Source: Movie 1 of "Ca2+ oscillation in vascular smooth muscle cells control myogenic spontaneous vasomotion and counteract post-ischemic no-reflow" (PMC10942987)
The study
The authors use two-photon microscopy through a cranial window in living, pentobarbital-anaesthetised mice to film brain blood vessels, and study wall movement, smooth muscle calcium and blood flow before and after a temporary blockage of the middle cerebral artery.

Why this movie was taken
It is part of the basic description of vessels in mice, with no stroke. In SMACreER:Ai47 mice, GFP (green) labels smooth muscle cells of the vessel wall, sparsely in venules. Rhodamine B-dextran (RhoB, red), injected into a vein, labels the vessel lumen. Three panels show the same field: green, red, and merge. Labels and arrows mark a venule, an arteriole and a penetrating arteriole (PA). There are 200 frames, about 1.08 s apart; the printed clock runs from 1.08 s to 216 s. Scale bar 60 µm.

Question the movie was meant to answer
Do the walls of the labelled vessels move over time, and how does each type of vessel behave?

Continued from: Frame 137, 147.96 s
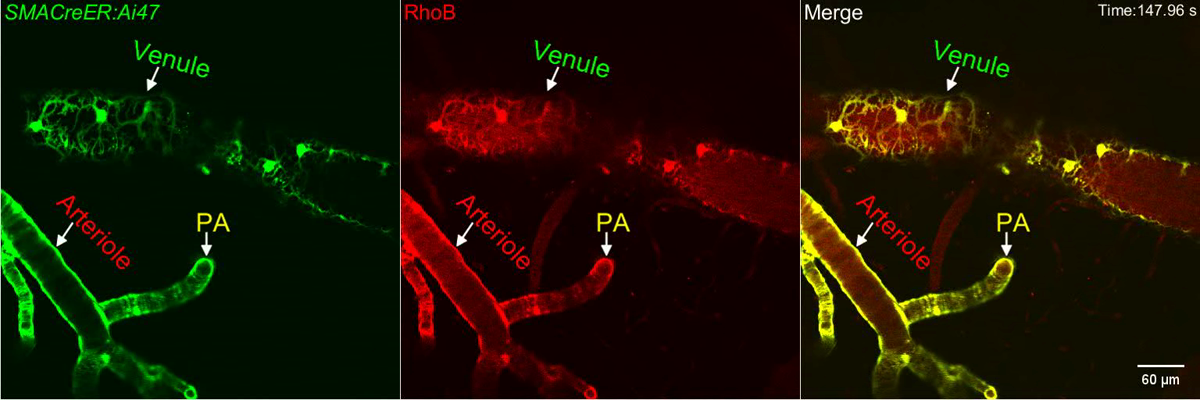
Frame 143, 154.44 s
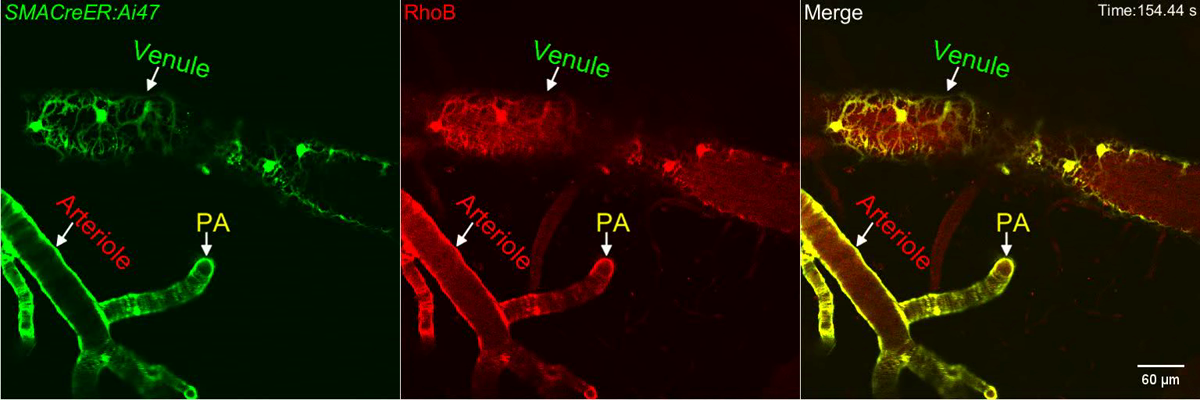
The arterial muscle continues to relax. Between 148 and 154 s the arteriole widens by a further 0.5 to 0.7 µm and the first part of the PA by about 0.3 µm, most of the way back to their calibre before the constriction. The neighbouring branch, which also narrowed, stays near halfway. The event has lasted about 35 s from onset to near recovery, much longer than one cycle at 0.1 Hz. It looks more like a single slow swing of tone than a regular rhythm.

The arteriole's cross-bands, sharper while it was constricted, become fainter as it widens. Muscle cells lengthening around the tube would probably do this, since the same sleeve is then spread over a larger circumference.

The venule's labelled cells hold their branches and spacing while its RhoB texture shifts between smoother patches and fine streaks, consistent with red cells still passing. The dim small vein shows no obvious change, so drainage seems to continue without visible wall movement.

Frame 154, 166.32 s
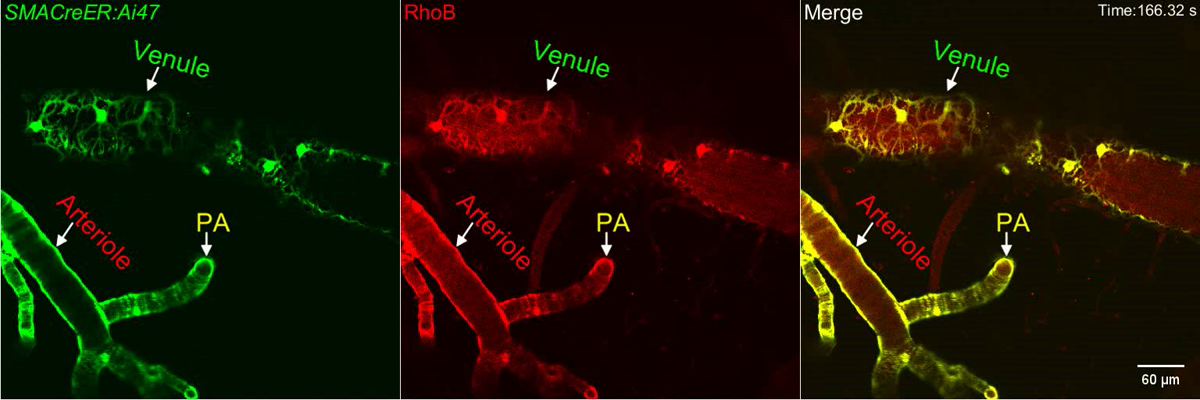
The arterial muscle completes its relaxation. The PA is back at its pre-constriction width by about 160 s and the arteriole by 158 to 166 s; the neighbouring branch returns more slowly and is nearly there. The arteriole now measures close to 47 µm in its upper and middle part, and the PA about 29 µm where it begins. The muscle therefore returns to almost the same set point after a single slow constriction, as expected when a brief activating signal ends and pressure re-expands the wall.

Earlier stretches were steady to within a percent or two, so this event shows that tone can change under pentobarbital without a continuous rhythm. What triggered it cannot be told from wall position alone.

The arteriole's cross-bands are now fainter than at the peak of constriction.

The venule's branched cells keep their spacing and its lumen keeps its width, while the RhoB texture inside shifts between grain and faint streaks, consistent with red cells still passing a still wall.

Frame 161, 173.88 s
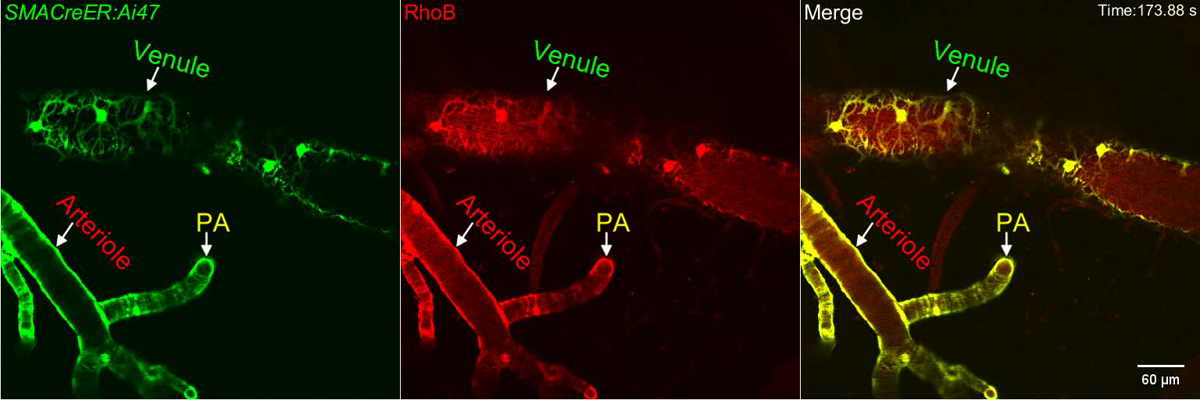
The arterial muscle holds the calibre it recovered. Over these 7.5 s the arteriole, PA and neighbouring branch change by less than about 1%, with no new constriction. After a slow contraction the muscle thus settles without overshooting far or starting a regular oscillation.

The arteriole's gentle edge waviness neither deepens nor moves along the vessel, and the PA's tip ring varies only within flicker.

The venule's branched cells and lumen width are also unchanged, while its RhoB texture shifts between streaks and grain, consistent with red cells passing a still wall. The arteriole's lumen has fine changing texture as well, though GFP bleed-through makes it harder to read. Speed is not measured here, so steady calibre cannot be taken to mean steady flow.

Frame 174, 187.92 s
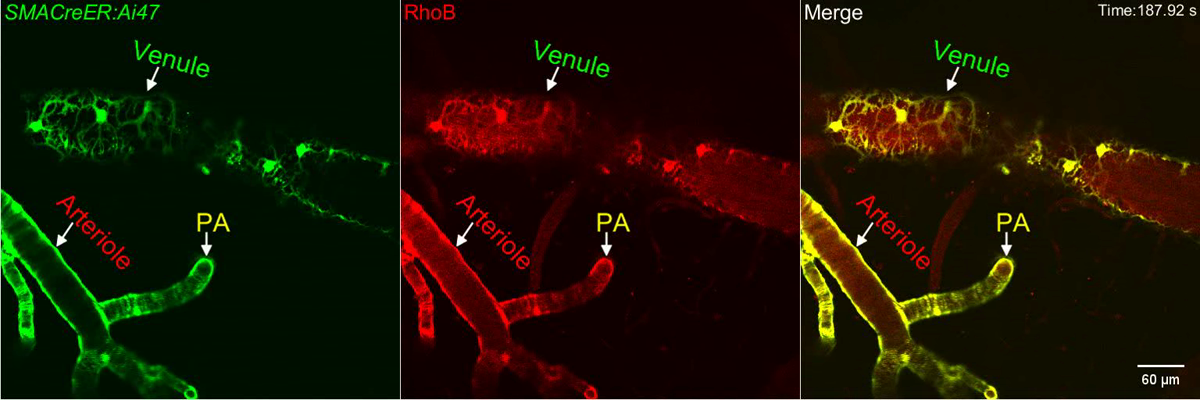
The arterial muscle begins to tighten again, slowly. Over these 14 s the PA and the neighbouring branch narrow by about 0.3 to 0.4 µm, between 1 and 2%, while the arteriole loses at most a few tenths of a micrometre, mostly after 183 s. The change is small and gradual, quite unlike the faster constriction that began near 116 s, so a slow rise in tone is more likely than a second event of the same kind.

The PA's tip ring varies only within flicker while its outer outline stays put, so no sphincter-like action can be claimed there.

The venule's branched cells keep their shape and position. RhoB texture in the venule still rearranges between streaks and grain, consistent with continuing drainage past a still wall.

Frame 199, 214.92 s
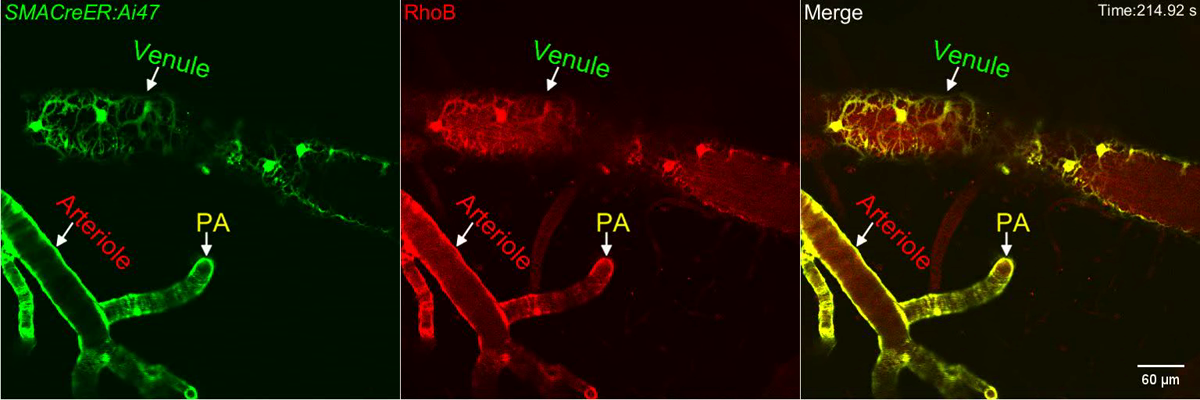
The arterial muscle ends the record with slightly raised tone. Over these 27 s the arteriole narrows slowly to about 46 µm in its upper and middle part and 48 µm lower down, up to 2% less than at 188 s, and the neighbouring branch follows. The first part of the PA stays near 28.5 µm. Compared with the first seconds, the arterial segments are now roughly 3 to 5% narrower, so a gradual rise in tone underlies the brief constriction seen from about 116 to 155 s. Its cause is unknown; a drift in anaesthetic depth, blood pressure or carbon dioxide could each do this.

In other work, cerebral vasomotion comes in episodes and is strongest in arterial walls and weakest in veins [PMC12361817], which fits an occasional arterial swing here, though this one is slower than the 0.05 to 0.25 Hz range studied there.

The venule's branched cells and lumen edges hold still, with RhoB streaks running more clearly along the vessel by the end, consistent with red cells still draining past a still wall.

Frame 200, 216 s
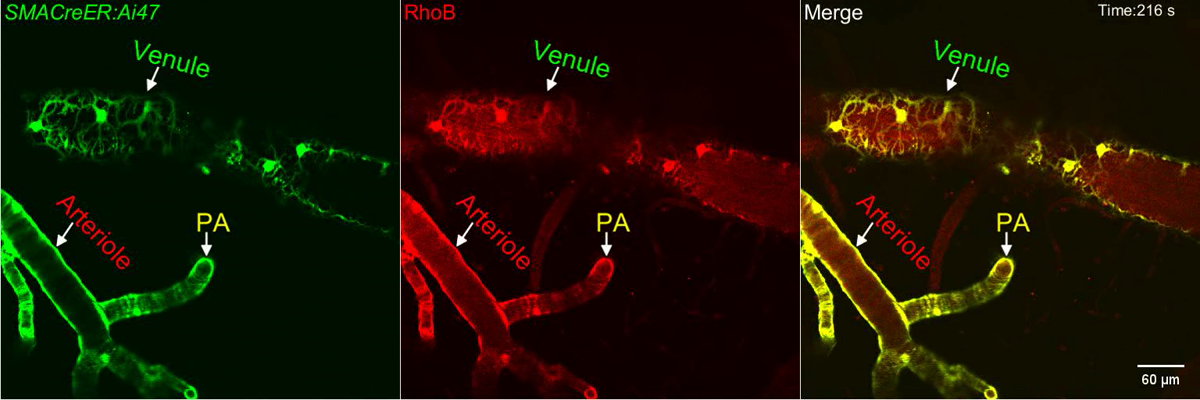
The arterial muscle does not visibly move in this last 1.08 s, only about a tenth of a 0.1 Hz cycle, so slow vasomotion would have had little time to show. The GFP-marked walls of the arteriole, PA and neighbouring branch coincide, and the faint differences in the arteriole's edge and the PA's cross-bands are no larger than flicker. Scalloping of that size cannot be read as contraction from single frames.

The venule's branched cells and lumen width also stay put, while its RhoB texture rearranges within this one frame. Blood cells passing through dyed plasma could rearrange it this fast; wall muscle probably could not without moving the labelled processes.

Over the whole record, the two vessel types behave differently. The arterial segments narrowed together by 3 to 5% from about 116 s, recovered by about 160 s, and drifted narrower overall, while the venule kept its width to within about 1%. A still venular wall fits its sparse, mesh-like labelled cells but does not prove they cannot contract.

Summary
Arterial smooth muscle controls blood supply here: cells wrapped around the arteriole and penetrating arteriole (PA) can shorten by actomyosin force and narrow the lumen, while the venule drains blood through a wall carrying only sparse, branched labelled cells. For the first 115 s the GFP-marked arterial walls changed little: apart from a slight dip and partial return (about 65 to 90 s), they narrowed by only a few percent. From about 116 s the arteriole, PA and neighbouring branch constricted together, were narrowest near 132 to 139 s (3 to 5% below 110 s; arteriole from about 47 to 45 µm in its upper and middle part), passed halfway back near 148 s and had largely recovered by about 160 to 170 s. The arteriole's edge became more scalloped and its cross-bands sharper near the peak, then faded. Tone then rose slowly, so the arterial segments ended roughly 3 to 5% narrower than they began. The venule's width stayed within about 1% and its cell processes in place throughout, while its RhoB texture kept rearranging, consistent with flowing red cells. RhoB in the arteriole lumen fell by only a few percent. Muscle calcium, pressure and flow speed were not measured.

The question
Yes, the arterial walls move and the venular wall does not, within these limits. Compare 111 with 134 s: both walls of the arteriole move inward, and the PA and neighbouring branch narrow at the same time; by 165 s the arteriole and PA have returned. The segments reach half-constriction within about 5 s of each other, with no resolved order of travel. The venular walls change their separation by only about 0.2 µm in these seconds. Whole-field drift or a depth shift would have altered the venular mesh too, so muscle contraction is the best reading. The movement is one slow constriction on a gradual drift, not a regular 0.1 Hz rhythm; faster fluctuations are mostly below 1% in the arteriole and cannot be told from pulsation or noise at one frame per 1.08 s. One field in one mouse cannot show how typical this is.

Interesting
1. An arteriole, its PA and a nearby branch constrict and relax as one unit without any stimulus. I am confident of the movement, not of its cause: electrical coupling, nerve input or a pressure change could each synchronise them. Filming muscle calcium together with blood pressure, and blocking gap junctions, would separate these.

2. Single venular cells spread branched processes over a wide patch of wall that stays still while the arterial tree contracts. Similar star-shaped cells on venules have been called venular pericytes [PMC8294852], and venular smooth muscle is usually described as lacking smooth muscle actin [PMC10771846], yet these cells are labelled through that gene. Staining for actin, and a local constrictor with diameter and calcium recorded, would test identity and contractility.

3. The arteriole's edge scallops and its bands sharpen near peak constriction. Each wrapped cell may indent its own ring as it thickens. Confidence is moderate, because a small tilt could add to it. Fast z-stacks with a calcium reporter in the muscle would test whether indentations follow calcium rises.

